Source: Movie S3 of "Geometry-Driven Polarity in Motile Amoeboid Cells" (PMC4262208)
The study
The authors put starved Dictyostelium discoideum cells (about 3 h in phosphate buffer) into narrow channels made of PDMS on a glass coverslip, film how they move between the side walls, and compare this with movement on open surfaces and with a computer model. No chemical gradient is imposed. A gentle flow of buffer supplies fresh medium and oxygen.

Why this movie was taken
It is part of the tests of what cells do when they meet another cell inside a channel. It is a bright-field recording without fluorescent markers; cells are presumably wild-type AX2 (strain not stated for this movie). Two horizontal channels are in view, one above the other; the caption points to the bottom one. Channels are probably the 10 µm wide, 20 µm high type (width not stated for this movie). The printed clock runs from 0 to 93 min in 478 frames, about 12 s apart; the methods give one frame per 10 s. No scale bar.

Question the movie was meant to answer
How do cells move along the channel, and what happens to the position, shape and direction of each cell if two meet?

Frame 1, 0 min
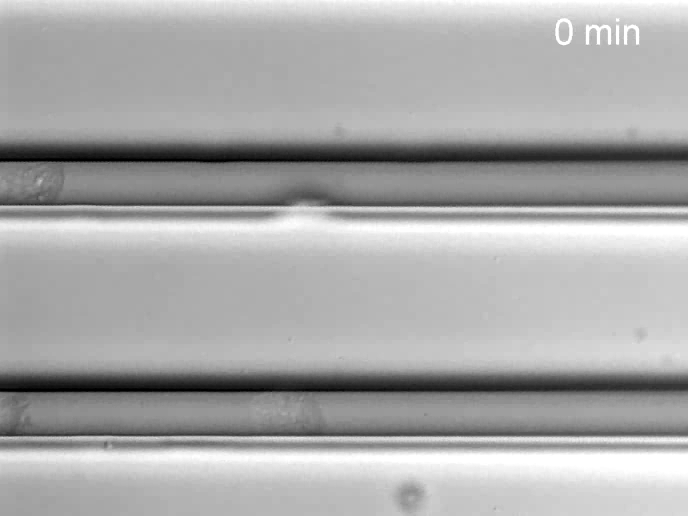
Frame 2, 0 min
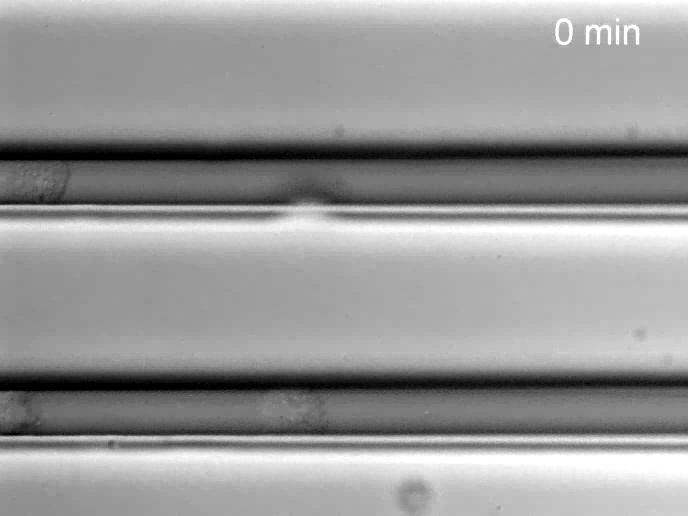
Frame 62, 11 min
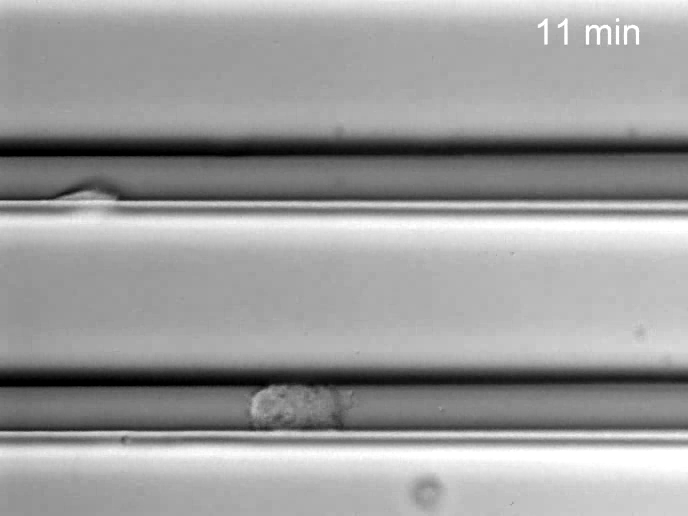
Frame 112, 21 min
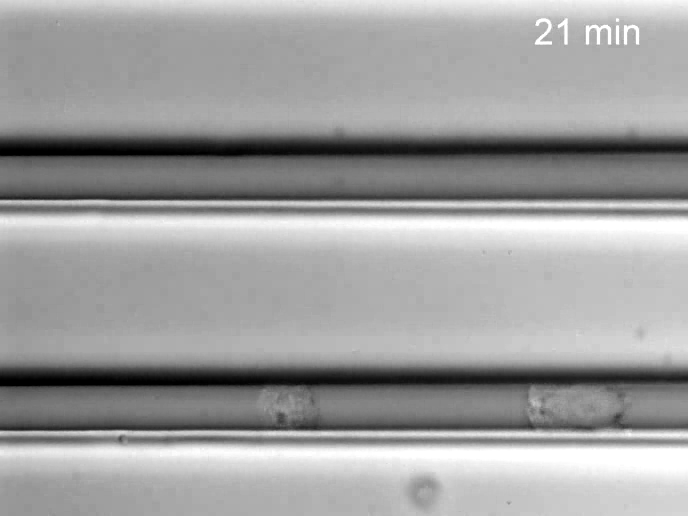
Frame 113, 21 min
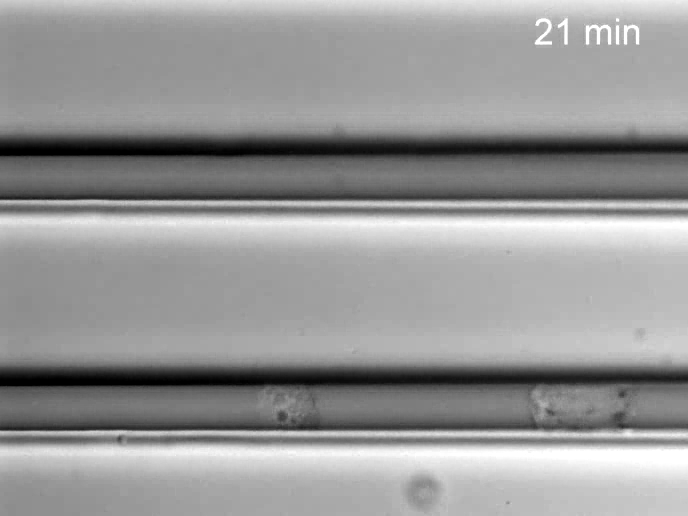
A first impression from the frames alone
The resident wavers around one site for the whole movie and comes back to it after being displaced. The frames show the resident repeatedly shifting by several micrometres in both directions, yet its centre at 93 min is close to where it was at 0 min. This holds after one cell passed it and another pushed it about 9 µm away (if the channel is 10 µm wide). A weakly polarized cell that switches at random should slowly drift, so the return hints at something tethering it: a local surface feature, a lasting adhesion out of the focal plane, or self-deposited material. That is inference, and one cell can return by chance.

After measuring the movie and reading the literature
A hesitant cell stays put, not provably tethered
One amoeba (1 of 1 that could be followed) shuffled back and forth over about 15 µm of channel for an hour and a half, only marginally more confined than chance wandering would give, and the paper already names such cells and very probably plots 20 minutes of this one.

The resident cell (1 cell, 1 movie) does waver around one place for the whole recording. The raw movie contains a 3 µm shift in its first 30 frames and constant jitter; I removed both with two agreeing marks on the sample. The cell then covers about 15 µm in all, with a standard deviation of 3.2 µm, while walking at least 88 µm. The observation stands.

The 'return' is weaker than it looked. At the end the cell is still walking left after an excursion around the second collision, and 40% of time pairs at least 50 min apart are as close as start and end.

Is it tethered? The deciding experiments are absent and the tests that can be run are borderline. In the hour between the collisions, 10% of simulated persistent walks stay as confined, and a spring is not clearly needed (p about 0.08-0.09, power about 55%). Against my reading, the full track gives p between 0.03 and 0.06, a 5 µm zone was always under the cell in the free hour (3.8% of simulated walks do as much), and the steps alternate with a period near 18 min (p 0.02 to 0.11 over choices). These results overlap and are uncorrected, and the full track includes two contacts and hand-read positions. So a slow reversal rhythm, a footprint or a hidden adhesion remain possible; chance wandering remains the simplest reading, at about 55%. I had argued that the moving edges exclude a fixed contact; that was wrong.

One persistent walker crossed the site without an obvious change of speed, and S1 and S2 hold no cell that can serve as a repeat (0 of 2).

The paper covers the behaviour: most channel cells turn often and go nowhere, and this cell is named 'the random walker'. Its Fig 1D, digitised by eye, overlies this resident from 69.4 to 89.4 min with r = 0.97 at equal scale; 0 of 4,000 simulated walks match so well. The largest rise in Fig 1D is thus very probably the response to a collision, which its caption does not mention. That is an inference from a curve match, useful to anyone reusing the figure.

Nearest known: footprints confine MDCK and Caco2 cells on lines (PMC8257581), and Dictyostelium on open agar is a persistent walker that becomes random (PMC2358978). What is left as new is an undecided statistic from one cell. Tracking many wavering cells for hours, and conditioning channels with earlier cells, would settle it.

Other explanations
1) Slow, roughly periodic reversal of polarity, about 18 min (about 20%). For: step autocorrelation -0.48 near 10 min and +0.41 near 19 min; scan over all periods p = 0.02-0.05 for the centre, 0.03-0.11 for the edges; p = 0.0009 in a check used lags chosen after seeing the data and is not relied on. Against: 3-4 cycles; spectral peak not significant (p = 0.23); one cell. 2) Self-confinement by deposited material (about 15%). For: flat MSD; fitted home 64.1-64.6 µm, relaxation 5-9 min. Against: borderline p; growth of the explored zone not tested. 3) Fixed adhesion or surface flaw under the cell (about 8%). For: the always-covered 5.1 µm zone leaves room for one; I first argued the opposite, and that was wrong. Against: no flaw is visible, the zone shrinks to zero width over the full track, and the 1 persistent walker that crossed the site moved on at similar speed (about 5.8 µm/min before; 5.2 leading and 6.3 trailing edge after; noisy edges). 4) Stage drift (about 2%): measured and removed; wavering remains.

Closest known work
PMC4262208 (source, opened): same cell and same class; left over are the full track and the confinement tests, which are inconclusive. PMC8257581 (opened): MDCK and Caco2 cells on 1D lines oscillate and stay in visited places through their own footprint, shown with conditioned substrates; other cells, fibronectin lines, days. PMC2358978 (opened): isolated Dictyostelium on open agar, persistence about 9 min at about 5 µm/min, crossing to a random walk over 10 h; this cell is far less persistent and in a channel. PMC7849737 (opened at search terms): Dictyostelium in narrow channels; no homing in the passages found. PMC2920832 and PMC5161303 (abstracts only): correlated walk of Dictyostelium; model of collisions on lines.

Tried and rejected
Template on the floor blob with a narrow search (hit its limit); speck template after frame 440 (defocus), replaced by the blob and checked by the speck minimum; first track, which jumped to the passing cell, discarded; first S1 wall detection, redone; the 70-90 frame speed in a check, a failed edge. Rejected: end point as proof of homing (cell still moving). Withdrawn: my earlier argument that moving edges exclude a fixed contact (a check shows an always-covered zone). Periodicity was tested with a scan and injected sine waves: power 13, 55 and 92% for 0.5, 1.0 and 1.5 µm per step, so a weak rhythm would be missed.

